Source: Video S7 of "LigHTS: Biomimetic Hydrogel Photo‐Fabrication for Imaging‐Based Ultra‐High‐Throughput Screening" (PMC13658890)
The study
The authors use UV light to form thin, soft gelatin-methacrylate (GelMA) hydrogels, flat or with surface grooves, directly in the glass-bottom wells of standard multiwell plates, and culture human cells on them for imaging.

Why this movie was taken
These gels were made by exposing a whole plate at once to collimated UV light from a mask aligner through a film photomask carrying parallel lines. HT1080 human fibrosarcoma cells, engineered with tubulin (RFP), F-actin (LifeAct-EGFP) and cell-cycle reporters, were filmed on them. Three panels show groove pitches of 40, 60 and 80 µm (left, centre, right); in the authors' analysis the groove axis is vertical. Gray is most likely the tubulin signal, as in the matching Video S5. Coloured outlines are computer segmentation masks of cells and coloured lines are their tracks; for matching plots the authors state that track colour only identifies the track. Confocal, 20x objective, one image every 15 min for 12 h; the printed clock runs from 0 to 720 min. A scale bar is drawn, but its length is not given in the text available.

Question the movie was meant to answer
How do cells move and what shapes do they take on gels of each groove pitch over 12 h?

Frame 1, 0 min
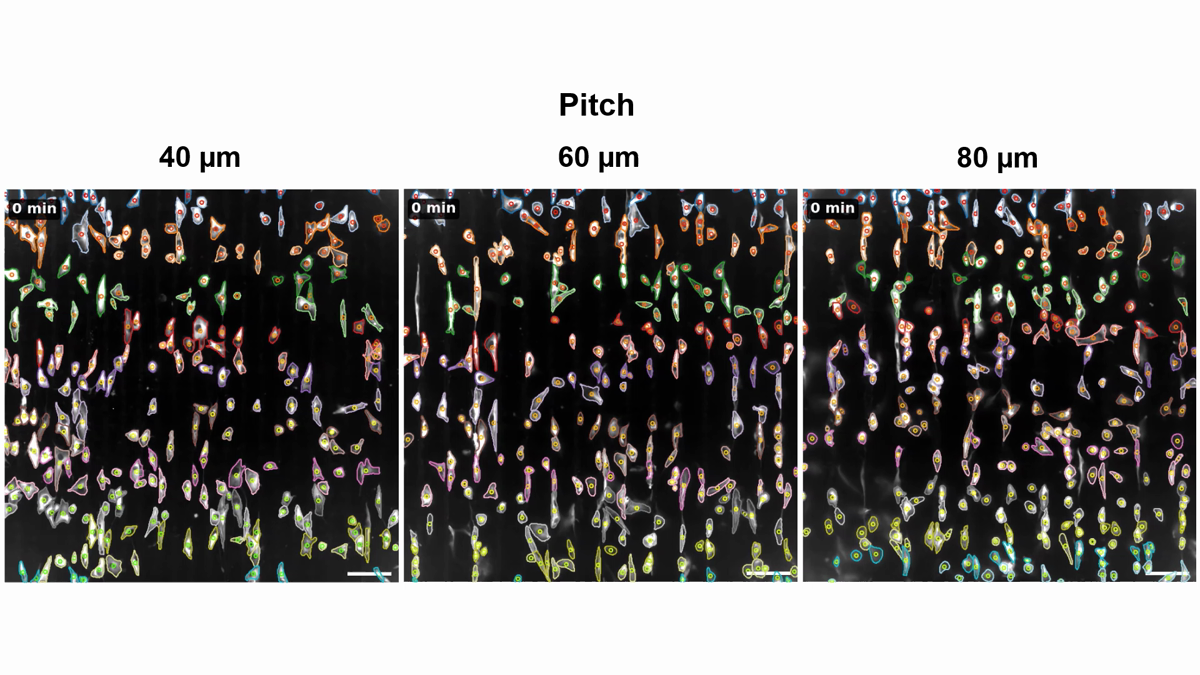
HT1080 fibrosarcoma cells are sitting on soft GelMA, a gelatin-derived gel that keeps integrin-binding and protease-sensitive sites, so they can grip it and may remodel it. In other work, these cells migrate mostly singly: actin drives protrusion, actomyosin contracts the body and retracts the rear, and microtubules help stabilise a long axis. Grooves can bias this cycle through contact guidance, because adhesions and protrusions extend more easily along a ridge or wall than across it. The movie tests how that bias depends on pitch, with the probable tubulin signal showing cell shape; each cell is outlined for tracking.

The cells have already attached and responded to the topography before filming began. On all three gels many are spindle-shaped, with tapered ends along the groove axis, among rounded and polygonal neighbours. At 60 and 80 µm they stand in files separated by nearly empty lanes, suggesting that they settled into or prefer one part of the relief. At 40 µm the files are less distinct and several cells spread broadly or lie obliquely, perhaps because they can bridge neighbouring features. Blurred cells at 80 µm probably lie at another depth. Rounded cells could be weakly spread, confined or preparing to divide; one frame cannot distinguish these, nor reveal movement.

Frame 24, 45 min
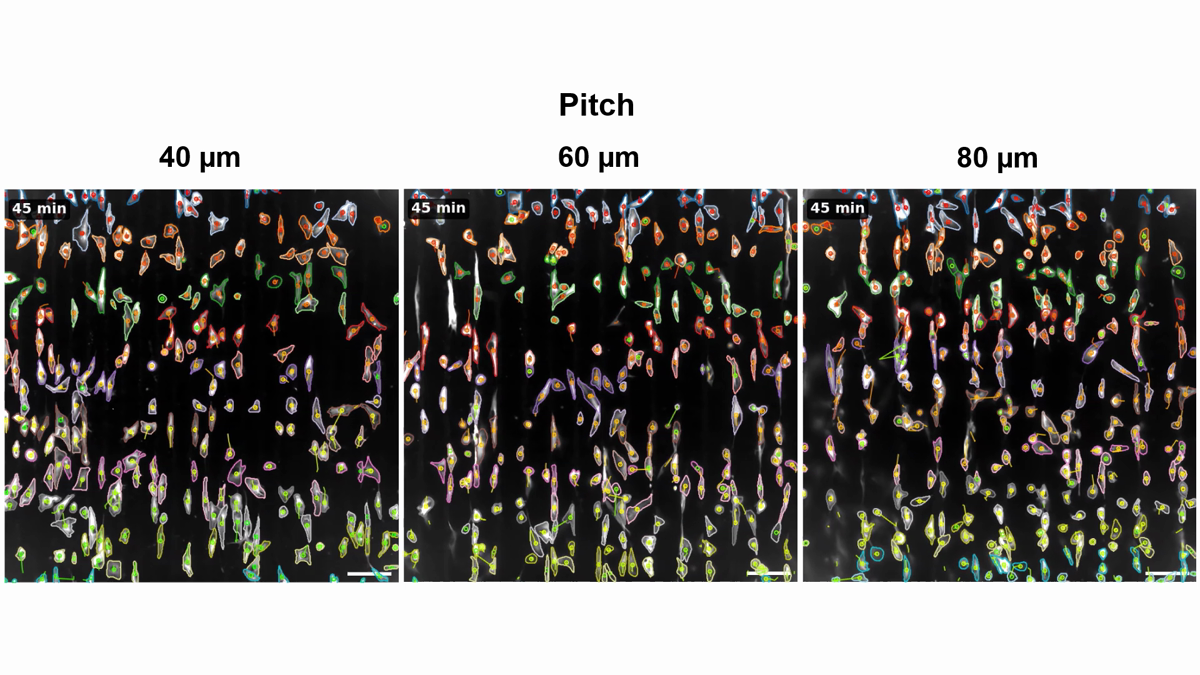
The cells have begun to crawl, but over 45 min most stay within about a body length of where they started. Many keep their positions while their outlines change, which fits protrusion and retraction cycling without much net advance. A smaller set moves further. At 40 µm, one cell leaves a straight track along the grooves while another moves obliquely, so guidance biases direction without dictating it.

The files at 60 and 80 µm persist, with nearly empty lanes between them, but the lanes can be spanned. Near mid-field at 80 µm, a broad cell reaches about 90 µm sideways between files at 0 min, is still stretched at 15 min and is compact by 30 min. It has probably released one foothold and been pulled in by actomyosin, so a sideways hold can fail within half an hour.

At 40 µm, a spindle cell on the left changes in another way: it draws its body together, leaving thin tails at 15 min, and is a bright sphere at 30–45 min. Tails left behind by a rounding body are typical of mitotic entry, and HT1080 cells on 2D substrates usually round fully to divide (PMC4872764), although the division itself has not yet happened. A second bright sphere near mid-field at 40 µm may be at the same stage. It is too early to rank the pitches.

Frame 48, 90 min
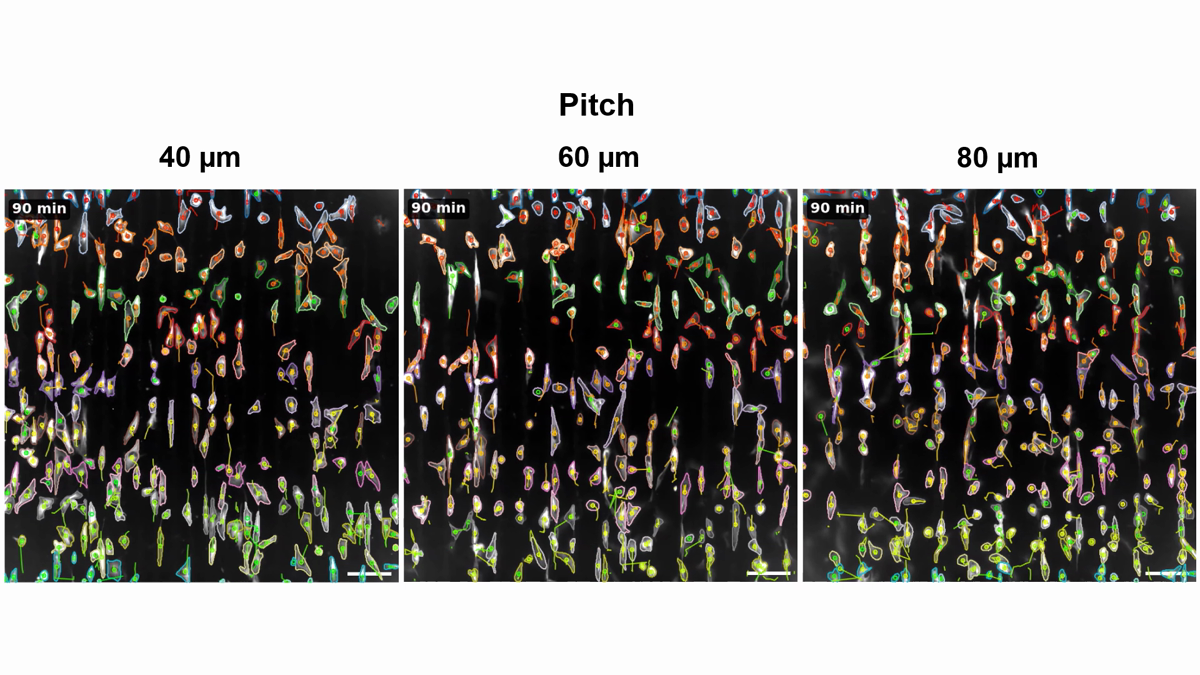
The cells are dividing as well as crawling. At 40 µm two spheres split between 60 and 75 min: the one near mid-field, round since 0 min, gives two daughters placed one above the other along the groove axis and still joined by a thin bridge at 90 min, and the one that rounded by 30 min on the left gives a touching pair lying obliquely. The bridge is probably the midbody, the bundled microtubules left between daughters, which would suit a tubulin signal. HT1080 cells therefore give up their footholds, divide and settle again within this assay, and some new tracks are real births.

More of the others now turn their protrusion-contraction cycle into travel along the grooves. Tracks lengthen mainly parallel to the axis at 40 and 60 µm, while many neighbours have barely left their starting points, perhaps because polarity, adhesion or contact with neighbours differs between them. At 40 µm some cells that had stretched sideways look shorter, although others still lie across the axis.

Near the centre at 60 µm, an oblique cell lengthens to well over 100 µm between 75 and 90 min, reaching partly across a lane, so long bodies need not be strictly axial. At 80 µm the files persist. One straight sideways link of about 60 µm appears within 15 min, roughly 4 µm/min, and is probably a tracking error.

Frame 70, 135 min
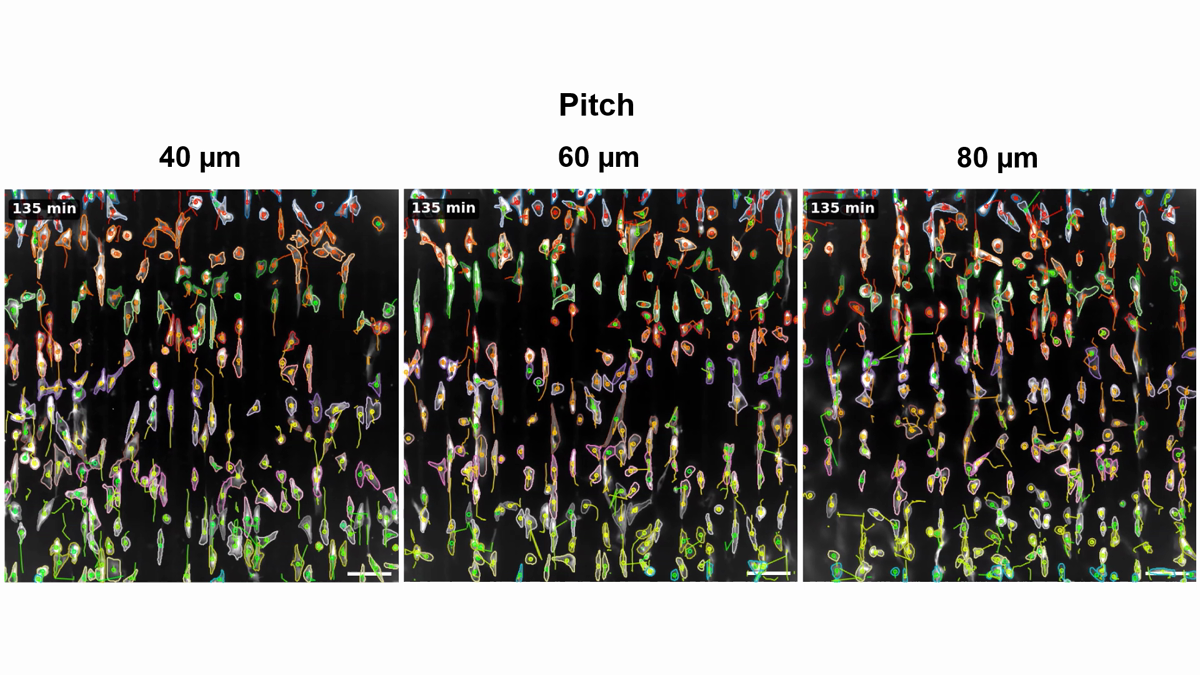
The faster HT1080 cells are holding their direction along the grooves, so contact guidance now shows up as sustained travel as well as alignment. At 40 µm several nearly straight axial tracks have lengthened, and similar ones run along the 60 and 80 µm files. A 60 µm cell on the left has moved about 110 µm down its groove since the start, roughly 0.8 µm/min, while its upper neighbour in the same groove stayed in place and stretched. That speed suits actin-driven crawling, and the contrast shows how differently two cells on the same relief can behave. Many others have barely advanced. At 80 µm one compact cell creeps in a shallow arc between files; with the path of a neighbour below it, its track looks like a loop, but no single cell is circling.

Guidance at 40 µm remains incomplete: some cells in the left part of the field stay stretched across the axis, probably because they keep adhesions on adjacent features.

At 60 µm, slender cells elongate along the grooves. At 80 µm the lanes stay sparse, and the suspicious sideways link remains as track history without a continuing sideways path, consistent with a linking error.

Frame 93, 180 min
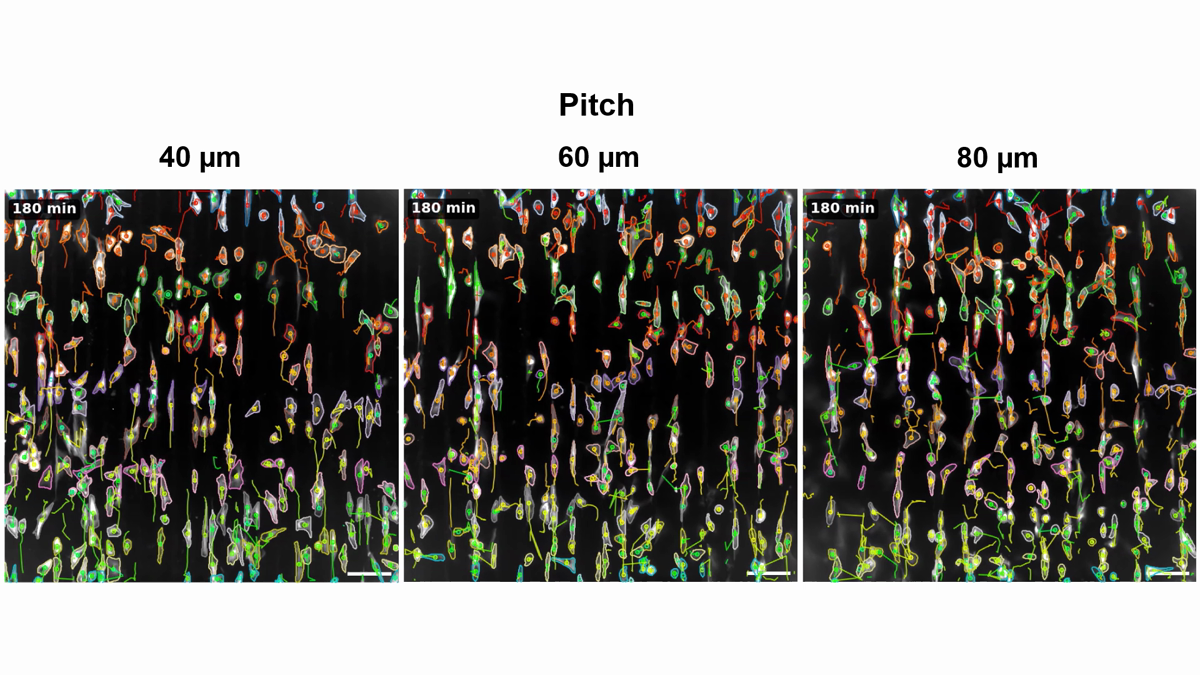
The guided HT1080 cells keep travelling along the grooves, so their polarity now persists over hours. At 40 µm several straight axial tracks lengthen again, and one path in the upper right runs obliquely before turning along the axis. That suggests a cell can change lane and then be recaptured by the relief. Many neighbours still hardly advance, so the grooves set direction more than they switch motility on.

At 80 µm, sideways bridging, present at some places from the start, is now conspicuous in the upper part of the field, where more cells lie obliquely between files and their outlines form connected, branching groups. On the right, one cell that was compact on its file swings out by 150 min and by 180 min lies almost straight across the lane. Cells there probably extend over the groove wall and grip a neighbouring feature or another cell, although touching cells could be outlined as one. Lower down, the files and sparse lanes persist, so confinement at 80 µm is local and leaky. Crossing rates cannot be ranked, because suspicious sideways links remain among the tracks.

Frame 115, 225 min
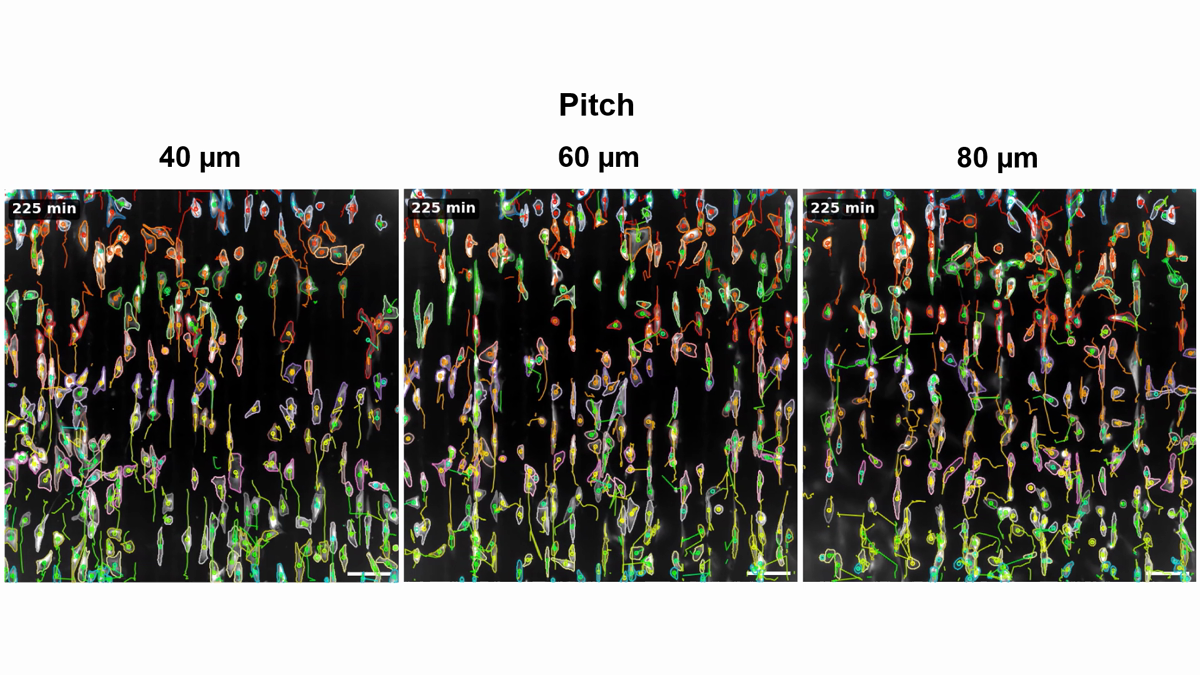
The HT1080 cells keep cycling between protrusion and retraction along the grooves, and the new information is mostly about how long sideways contacts last. At 80 µm some connected, oblique outlines in the upper field give way to shorter, more separate cells: there a cell has probably lost or released one attachment, although different splitting of touching cells could look the same. Other bridges hold. The cell on the right that swung off its file by 150 min still lies across the lane, and an angular group in the upper field stays spread. Release is therefore local and uneven. The files below persist.

At 40 µm, axial tracks lengthen modestly, while a group of touching, polygonal cells in the upper right remains broad and barely advances. Holding several adhesions, or contact with neighbours, probably keeps such cells from forming one dominant front. A new straight sideways link at the left appears in one 15 min step and is more likely a tracking error than a crossing.

At 60 µm, spindle cells still dominate, but a broad cell in the upper field shows that guidance is incomplete there too.

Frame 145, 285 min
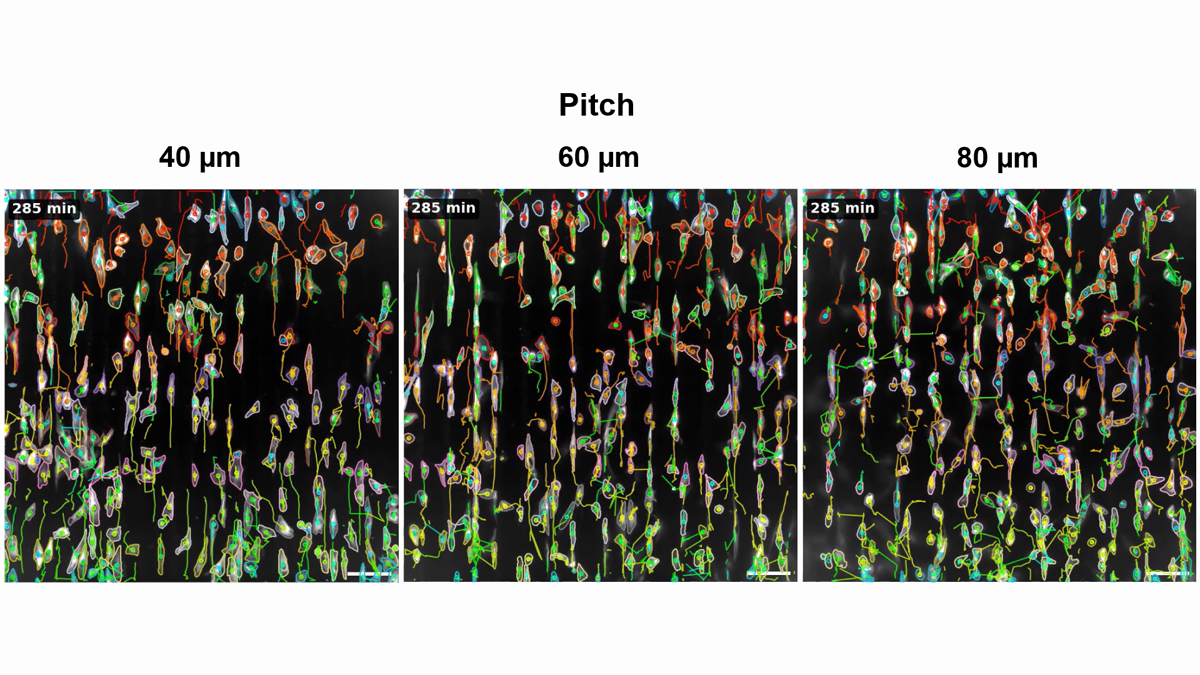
The HT1080 cells are still crawling mainly along the grooves, with many local shape changes for little net travel. Axial tracks at 40 and 60 µm lengthen modestly, and neighbours that were nearly stationary mostly remain so.

At 40 µm, the broad, touching cells in the upper right lose some of their angular shape, becoming more compact without leaving. They have probably released or pulled in some sideways attachments, so even this slow group is remodelling its adhesions. On the right, about halfway down, a tapered cell becomes compact and rounded by 270–285 min. Retraction or mitotic rounding would fit; no clear daughter pair is visible yet. The crowded group at the lower left persists, probably held by contacts or overlap, though blur there makes individual cells hard to separate.

At 60 µm, slender cells in the upper left stay stretched along their grooves, showing that elongation need not bring rapid advance. At 80 µm, cells in the upper field again span files obliquely while the files below persist, supporting repeated, local bridging. New straight links remain poor evidence for crossings.

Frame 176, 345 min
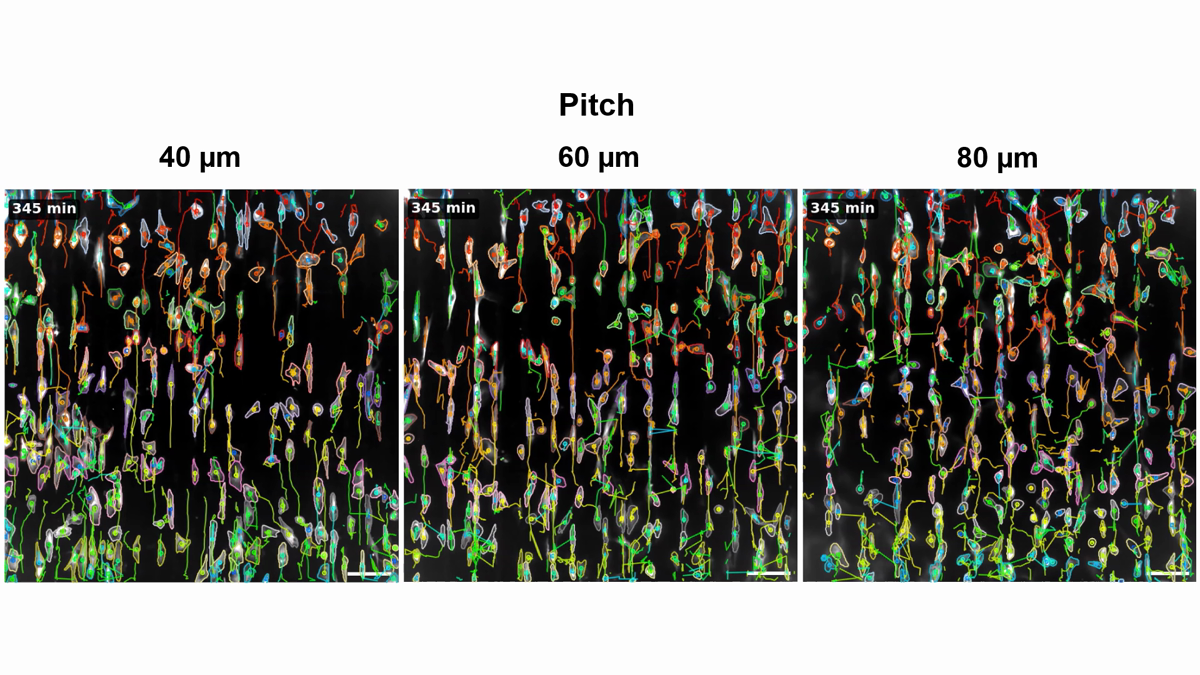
HT1080 cells can leave their lane, and at 40 µm this hour shows the start of a sideways move. Near mid-field a bright, compact cell travels across the axis from 300 min in small, continuous steps, about 25 µm by 345 min, extending a broad arm ahead of it. Its body moves with its track, unlike the straight jumps, so this is real crawling; it probably anchors a new adhesion over the neighbouring feature before its rear lets go.

On the right, a long axial 40 µm cell still stretched at 300 min collapses to a teardrop by 315 min and is round by 330–345 min, which fits mitotic entry. The neighbouring cell that had compacted earlier does the opposite and lengthens again without daughters, so its rounding was a retraction. Higher on the right, a cell spread over several features becomes a slender axial one by 330–345 min, so lateral footholds can be exchanged for axial polarity. The bright spindle near the upper left stays long, and the crowded lower-left group persists.

At 60 µm, a very slender cell in the upper left looks shorter, suggesting that extreme elongation can end in retraction. At 80 µm, angular cells spread between files in the upper field and mid-field, though the files hold. New short tracks mix births with broken links, so their number does not measure proliferation.

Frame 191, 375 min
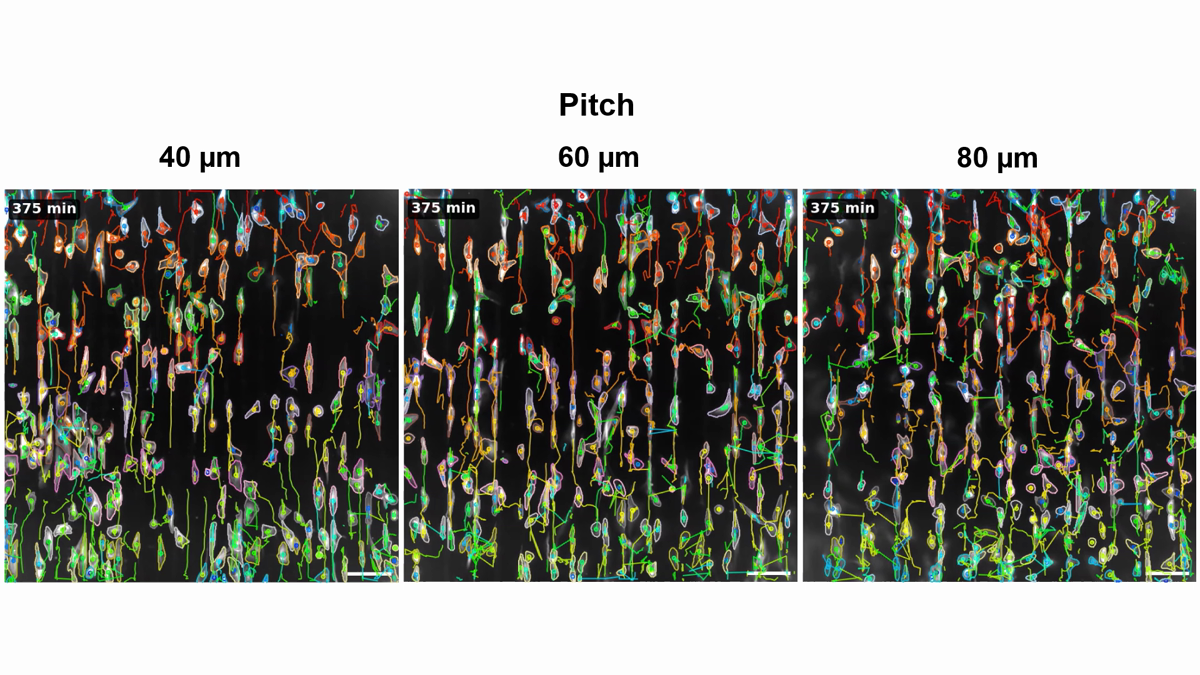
At 40 µm the cell that set off sideways completes a crossing. It moves on from 345 min as a compact, then rectangular body, and by 375 min it lies across the axis on the far side of its former neighbours, about 60 µm from where it was at 300 min. That is more than one groove spacing, at about 0.8 µm/min, as fast as axial travel, so the relief biases direction without forming a barrier to every cell.

Most others hold their places and polarity. The long spindle near the upper left is still stretched along the axis: its new outline covers only part of it, while the signal continues below. The rounded cell on the right stays a sphere throughout, consistent with mitosis still in progress.

At 60 µm, a bright oblique cell on the left, detached from the file on its right, meets the tip of an axial spindle in the next groove by 360 min and forms an L with it at 375 min. It has probably found a foothold there. The slender oblique body near the centre has occupied its place since about 90 min, so bridging is neither special to 80 µm nor always brief; overlap with other cells leaves some doubt that it is one cell. At 80 µm, the files and angular bridging cells persist.

